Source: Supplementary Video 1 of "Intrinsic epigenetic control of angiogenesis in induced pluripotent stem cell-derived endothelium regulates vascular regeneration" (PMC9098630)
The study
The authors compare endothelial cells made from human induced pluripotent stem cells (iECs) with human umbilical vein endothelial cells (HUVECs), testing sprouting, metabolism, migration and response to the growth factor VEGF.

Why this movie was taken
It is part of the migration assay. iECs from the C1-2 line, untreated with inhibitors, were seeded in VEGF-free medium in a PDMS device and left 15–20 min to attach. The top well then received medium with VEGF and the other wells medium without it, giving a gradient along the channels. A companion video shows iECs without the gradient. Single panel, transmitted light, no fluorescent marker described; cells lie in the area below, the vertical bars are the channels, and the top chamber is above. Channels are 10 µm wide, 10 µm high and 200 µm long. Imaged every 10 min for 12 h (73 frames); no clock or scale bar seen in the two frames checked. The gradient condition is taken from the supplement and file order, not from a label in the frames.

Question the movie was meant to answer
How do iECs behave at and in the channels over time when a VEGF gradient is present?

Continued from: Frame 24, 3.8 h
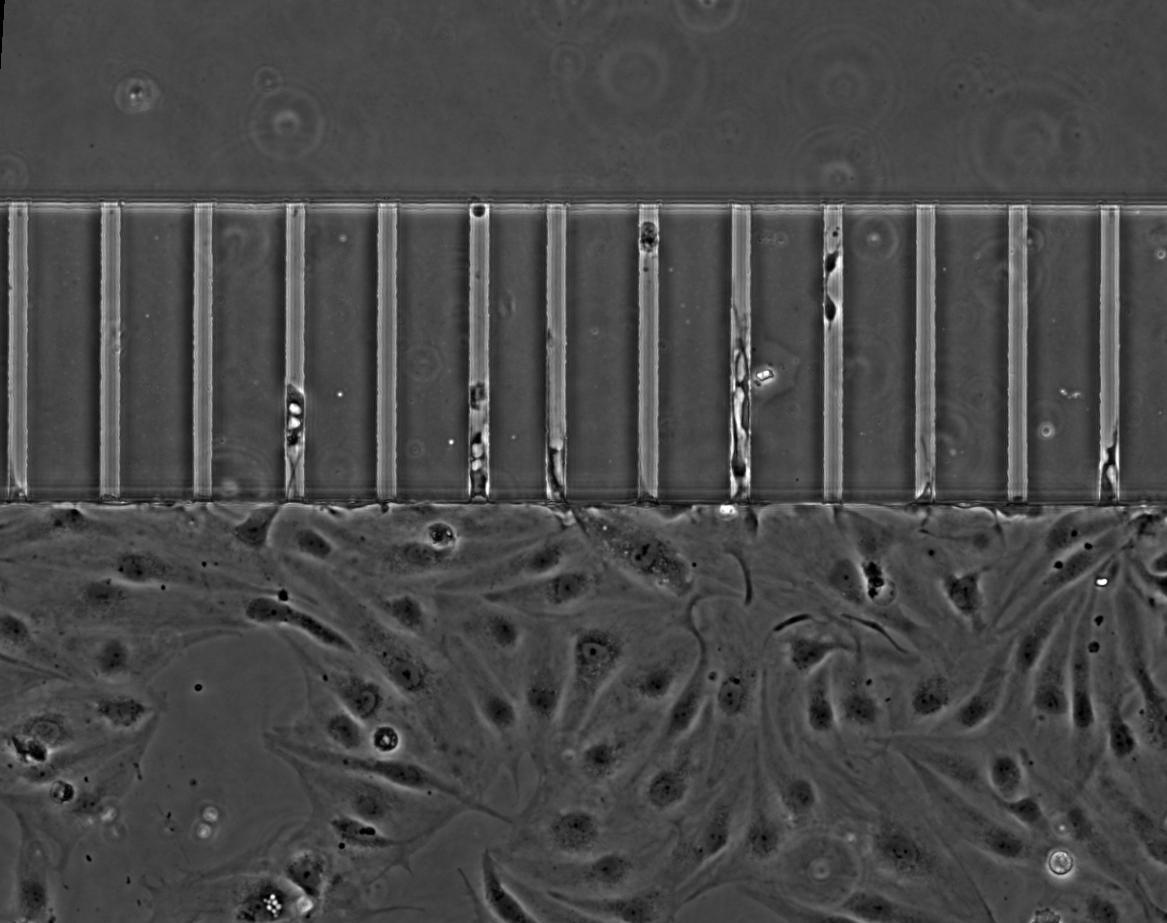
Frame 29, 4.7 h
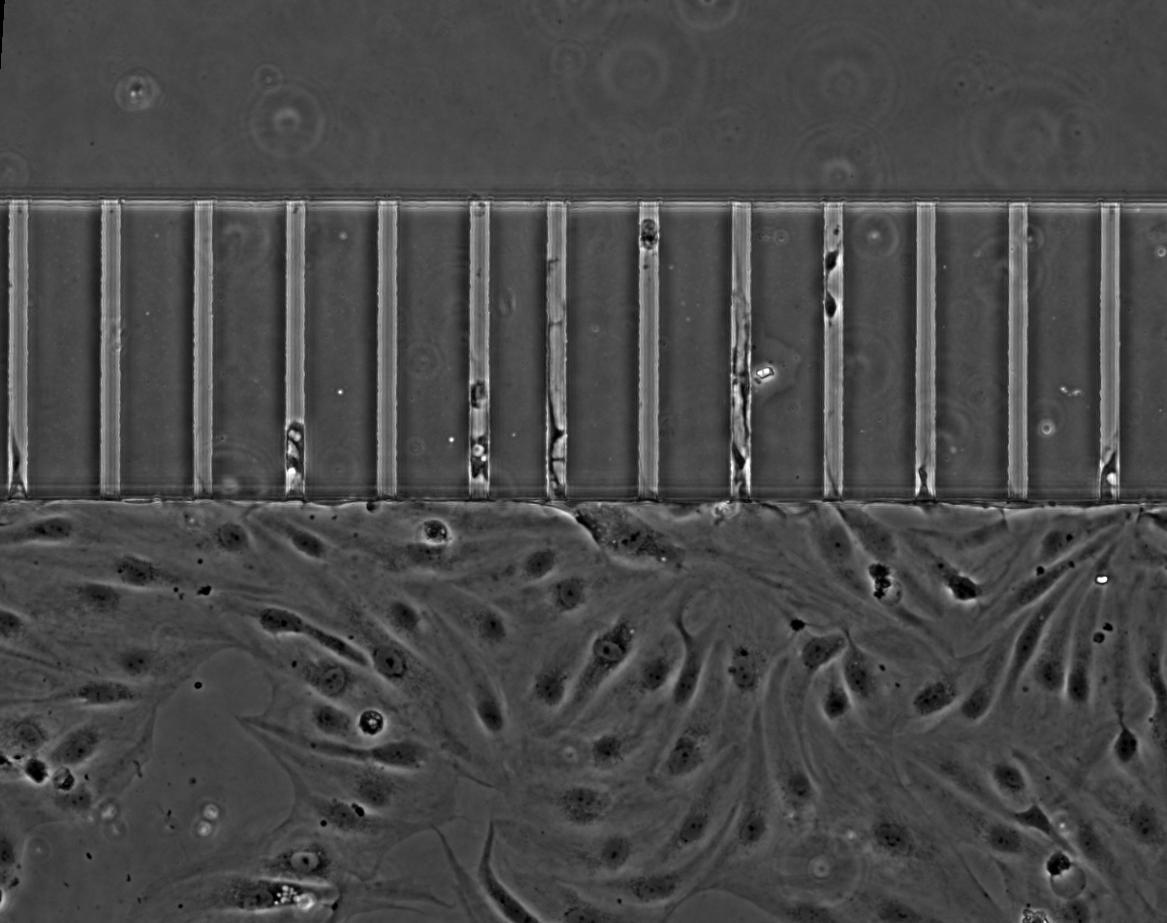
The iEC in the middle tunnel now takes the lead, while two cells that entered earlier lose more ground, so time spent in confinement does not predict progress. Its thin process extends steadily from about 110 to 160 µm inside, near 1 µm per minute, and dense material spreads to about 70 µm behind it, consistent with protrusion running well ahead of body transport.

At that mouth, bright strands beside the granular cell tighten and then vanish late, leaving its edge blunt and withdrawn. The process keeps its length, so my suggestion that it belonged to the granular cell looks unlikely; probably a contact between two cells broke.

The left-hand leader retreats about 25 µm in steps, and the far-right cell also withdraws. The cell right of centre gains little. Meanwhile the leftmost cell re-extends, and a dense body enters a tunnel near the right, showing that retreat is reversible. The round dark body that had plugged the exit above the earliest leader disappears within 10 minutes, at about 4.5 h; its sudden loss without prior spreading suggests a detached cell or debris floating away.

In the open area, elongated cells near the right entrances point toward them, but crowding could align them as well as VEGF.

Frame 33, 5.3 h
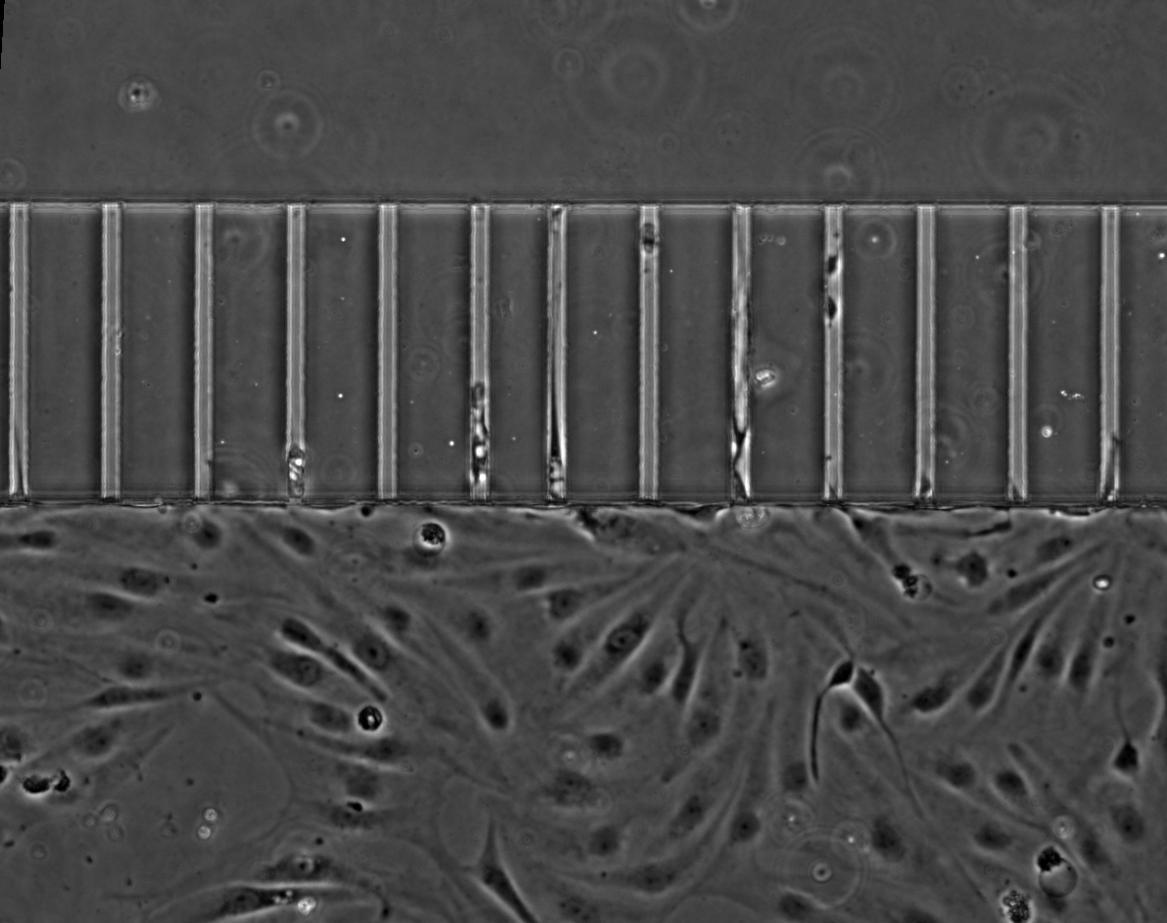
The middle-tunnel iEC has now probed the full passage, but its body has not crossed. Its thin front keeps up its pace or quickens slightly, moving from about 160 to 180 µm in 20 minutes and reaching the VEGF-side exit within 30 minutes, while dense strands stretch along the wall and rounded contents remain near the entrance. The unresolved step is probably transporting the nucleus and bulky cytoplasm.

Right of centre, the iEC's dense lower part moves inward about 15–20 µm and narrows to a waist, consistent with contraction behind the front. Others lose ground: one cell farther left withdraws about 15–20 µm, and the recent entrant near the right abruptly pulls back its body, leaving only a small process. The far-right cell re-extends a slender tip; the compact bodies near the VEGF side barely move.

In the open area, a cell withdraws its entrance-facing process, narrows and elongates a long process away from the channels, while its neighbour does much the same. VEGF clearly does not impose one polarity on this population.

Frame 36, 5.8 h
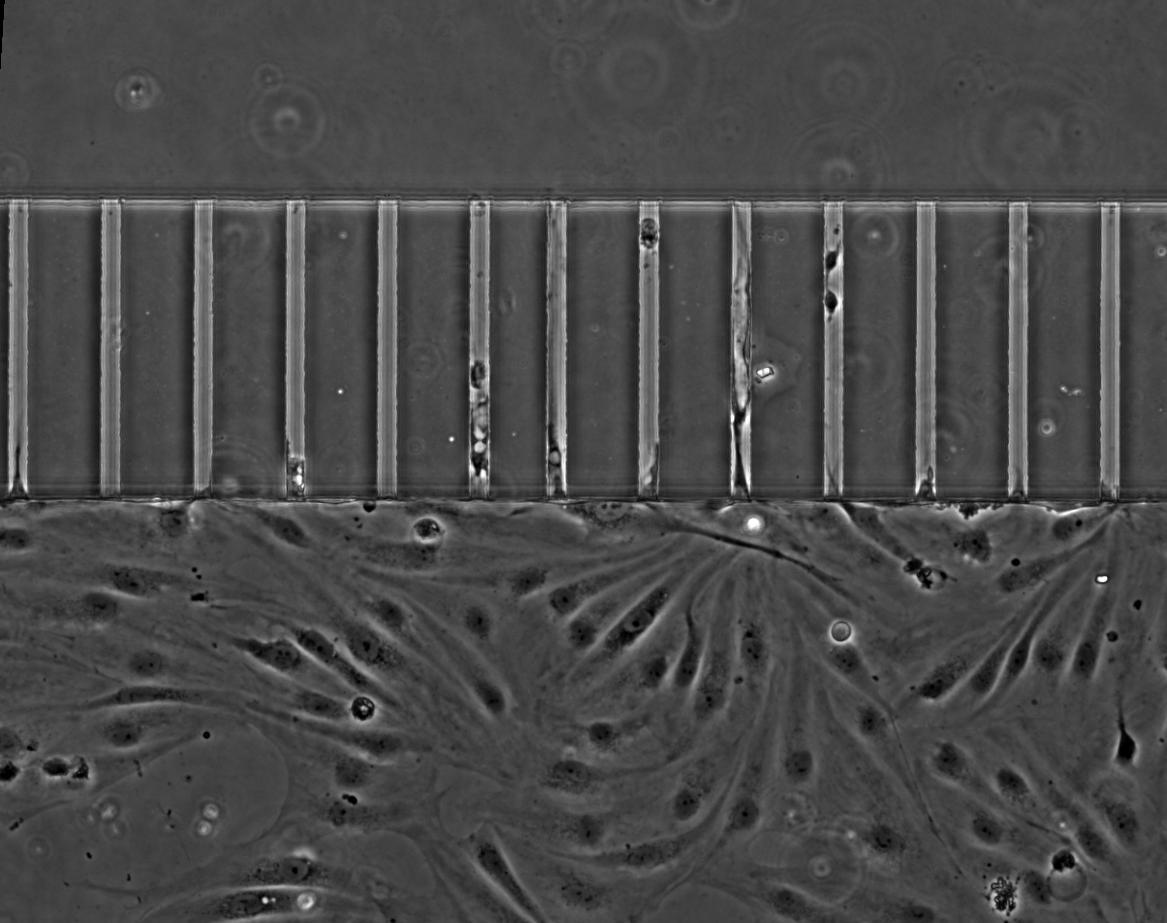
Entry into the channels continues while cells outside are lost or remodelled. In the tunnel just right of the middle one, a new iEC pushes about 35 µm inside, mostly in the last 10 minutes, probably by fast actin-driven protrusion. Right of centre, the iEC's dense body gains about 10 µm, and a hair-thin process now runs ahead of it to near the exit, so a second cell has probed the full tunnel before its body follows. Just left of the middle tunnel, the earliest leader, long stalled, surges about 15 µm. The left-hand leader's body stays low and adds only a thin spike. The middle-tunnel body remains near the entrance, so transport still lags probing. The far-right cell loses its slender tip late.

In the open area, the cell with the long process away from the channels rounds up, then absorbs or loses that process between 10 and 20 minutes. Detachment or death is likely, though mitotic rounding is possible; its earlier narrowing may therefore have been contraction, not polarity away from VEGF. Beside the entrances, a thin dark process breaks into beads within 10 minutes, suggesting death.

Elongated cells fan toward two entrance regions, a local alignment that traction, crowding or VEGF could each produce.

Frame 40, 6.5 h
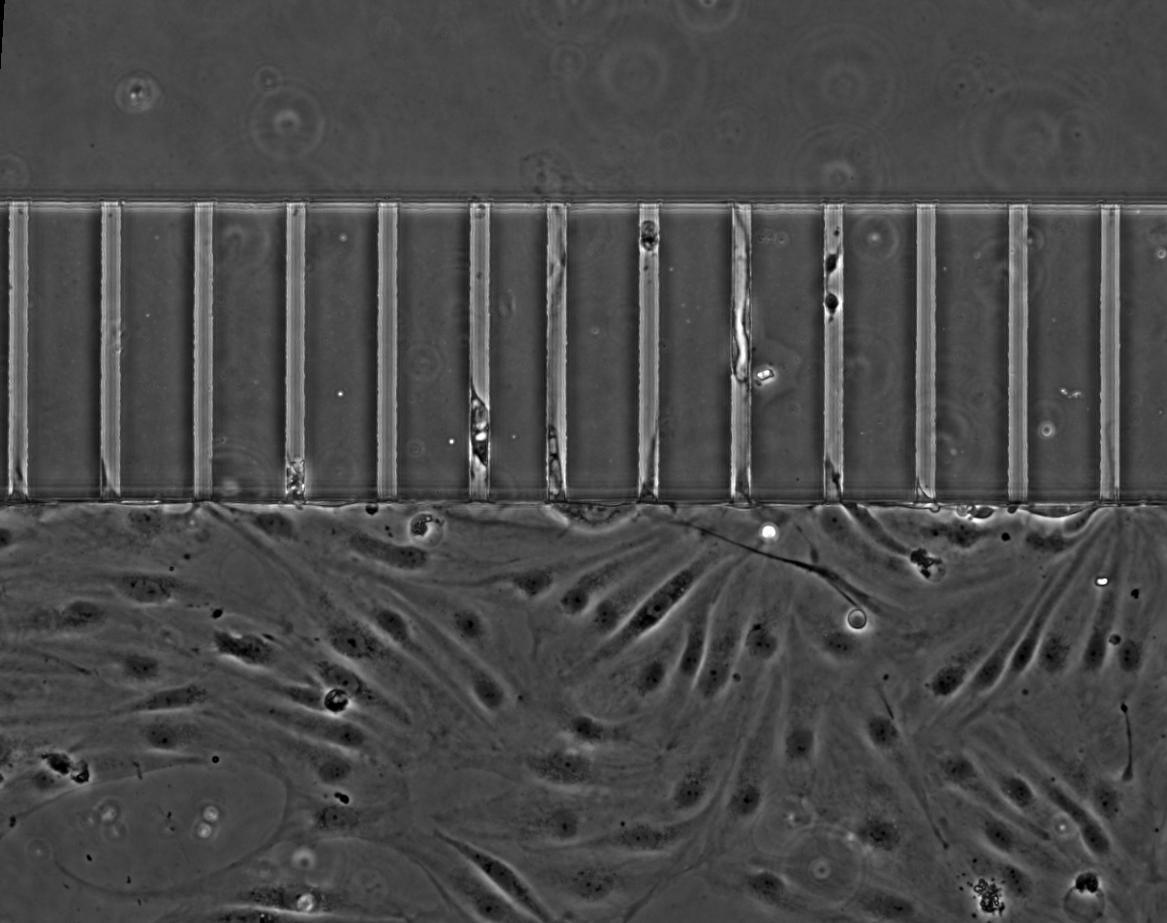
Two iECs now pass new stages of confined migration: one fully commits its body, while another reaches the VEGF chamber. Right of centre, the cell's dark tail stays anchored at the entrance at first, then releases within about 10 minutes. The rear recoils, ending roughly 75 µm farther in, and the body shortens and thickens, as expected when rear adhesions fail under myosin tension.

The middle-tunnel iEC pushes a thin, ruffled lamella out of the exit, and it keeps spreading there. Release from confinement probably lets actin protrusion fan out. Its rounded contents remain near the entrance, so this is not yet a complete crossing.

The left-hand leader instead retracts its front about 20 µm in steps and compacts. Near the right, another cell brings dense material inside while its neighbour withdraws.

Outside, cells still fan toward the entrances, while one dark cell on the right collapses to a thin strand, probably detaching or dying. Crossing toward VEGF fits chemotaxis, but wall guidance could also produce it.

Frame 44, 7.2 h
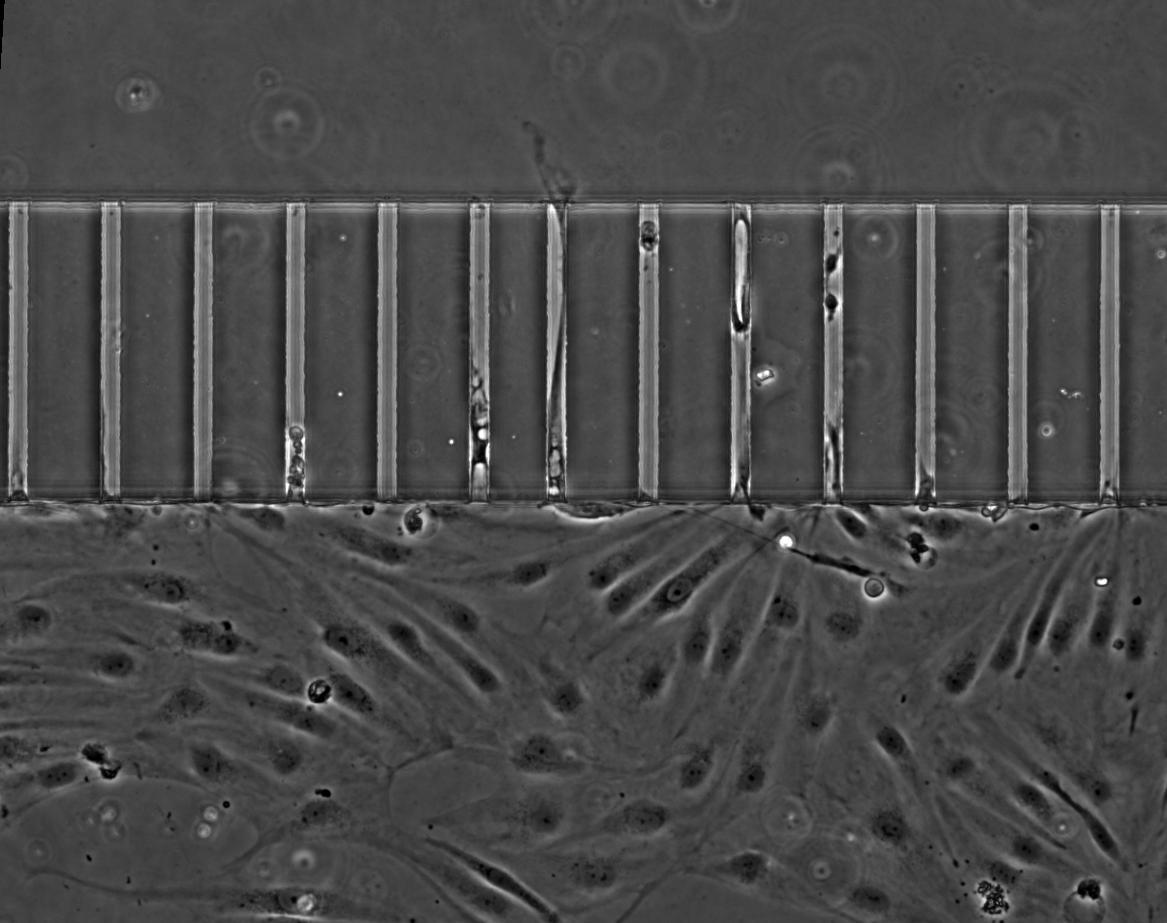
Crossing advances mainly as extended fronts and pulling rears, and the gap between them is clear. In the middle tunnel, the iEC's broad lamella narrows and then extends about 55 µm into the VEGF chamber. Late in the interval its in-channel portion becomes a sharp, taut strand, as expected under tension. Its rounded contents still sit near the entrance, so the bulk has not followed.

Right of centre, the committed iEC moves its rear about 30 µm inward, mostly in the last 20 minutes. Its thick body now lies just short of the exit, probably pushed by myosin contraction.

Entry stays reversible: just right of the middle tunnel, the recent entrant withdraws almost completely within 30 minutes. Its neighbour near the right brings dense material about 25 µm farther in, and another cell's slender process lengthens on the left. The left-hand leader regains about 15–20 µm, but only as a string of round granular beads, which looks more like blebbing or breakup than recovery.

Outside, the fan of cells toward the entrances persists. The dark cell crossing it draws in its long process and compacts, while the collapsed strand on the right fragments, which favours death.

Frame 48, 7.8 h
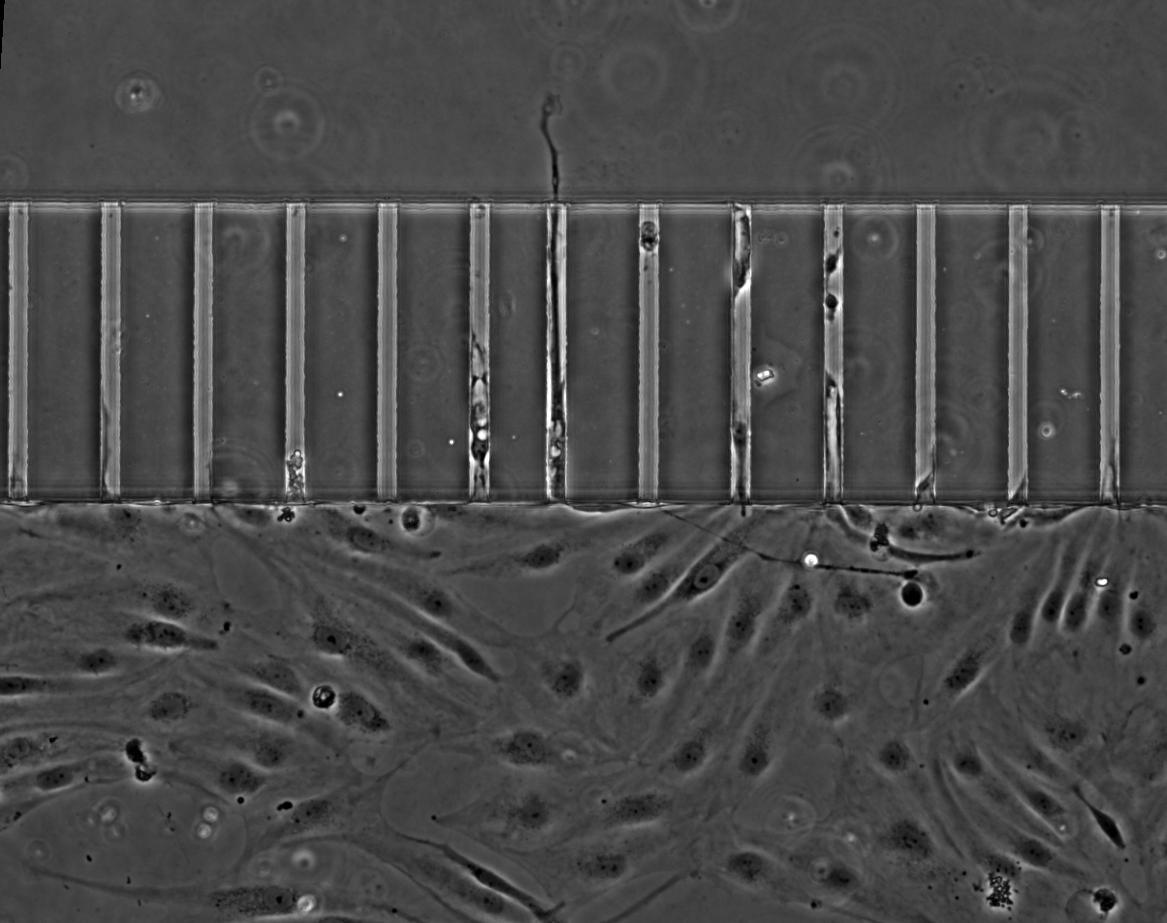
Confined migration gains momentum, mainly through bodies following fronts. Right of centre, the committed iEC draws its rear another 25–30 µm inward, so its body lies compact against the exit, though no front emerges. Behind it, a second iEC enters the same tunnel: dense, possibly nuclear material moves about 45 µm inside, and its tail outside shortens over the last 20 minutes, probably pulled in by myosin.

In the middle tunnel, the iEC's tip reaches about 70 µm into the VEGF chamber, mostly in the first 20 minutes, then its lamella collapses into a thin strand. Rounded contents shift inward 10–15 µm late. The taut strand I noted inside faded before a thicker one formed, so that tension was not steady.

Near the right, another front gains about 30 µm; just left of the middle tunnel, a stalled cell re-extends about 20 µm. The left-hand leader drops back abruptly and looks granular, possibly deteriorating. Outside, one fan cell narrows its rear into a long tail, consistent with polarity toward the entrances.

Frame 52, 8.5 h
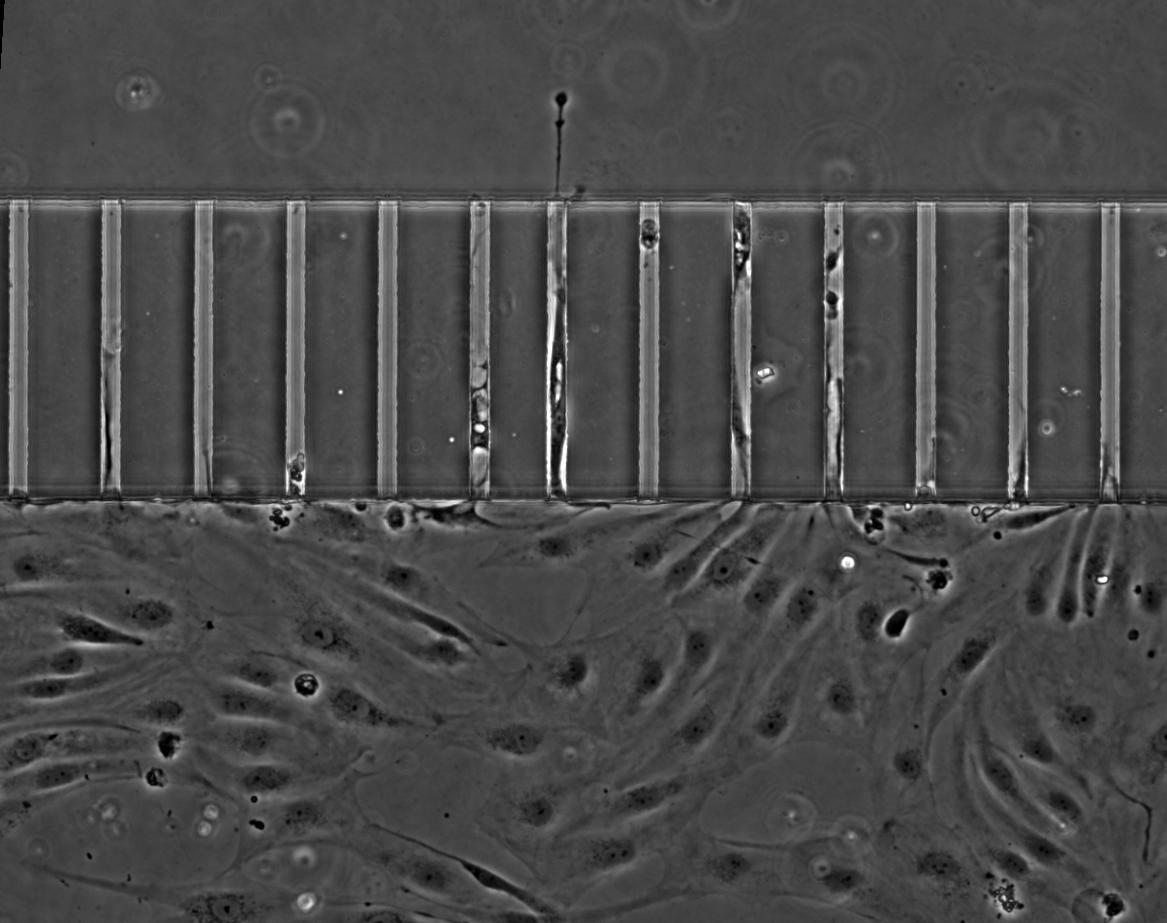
The middle-tunnel iEC begins to deliver the bulk that lagged behind its front. Its dense contents and bright inclusions shift roughly 35–40 µm inward, while its process in the VEGF chamber keeps its length but thins to a beaded thread ending in a dark bulb by 8.5 h, as expected when cytoplasm drains from a poorly supported protrusion. A small new front appears at the exit late, so the cell may be replacing that protrusion.

Right of centre, the first iEC stays against the exit, increasingly granular, so stress is possible. The follower's outside tail disappears, but its dense part only wavers around 40–50 µm, so entry is complete without further advance. Near the right, the entrant's front reaches about 110 µm. Just left of the middle tunnel, the cell that had re-extended gives back about 15 µm. On the left, a slender process lengthens by about 35 µm. Fronts grow at two right-hand entrances, but one nearby collapses late.

Outside, a fan cell absorbs its tail as its nucleus edges forward, completing a protrusion–retraction cycle. The dark cell's long process breaks up between 8.0 and 8.2 h, ending in fragmentation. Another dark spindle collapses to a strand, probably detaching or dying.

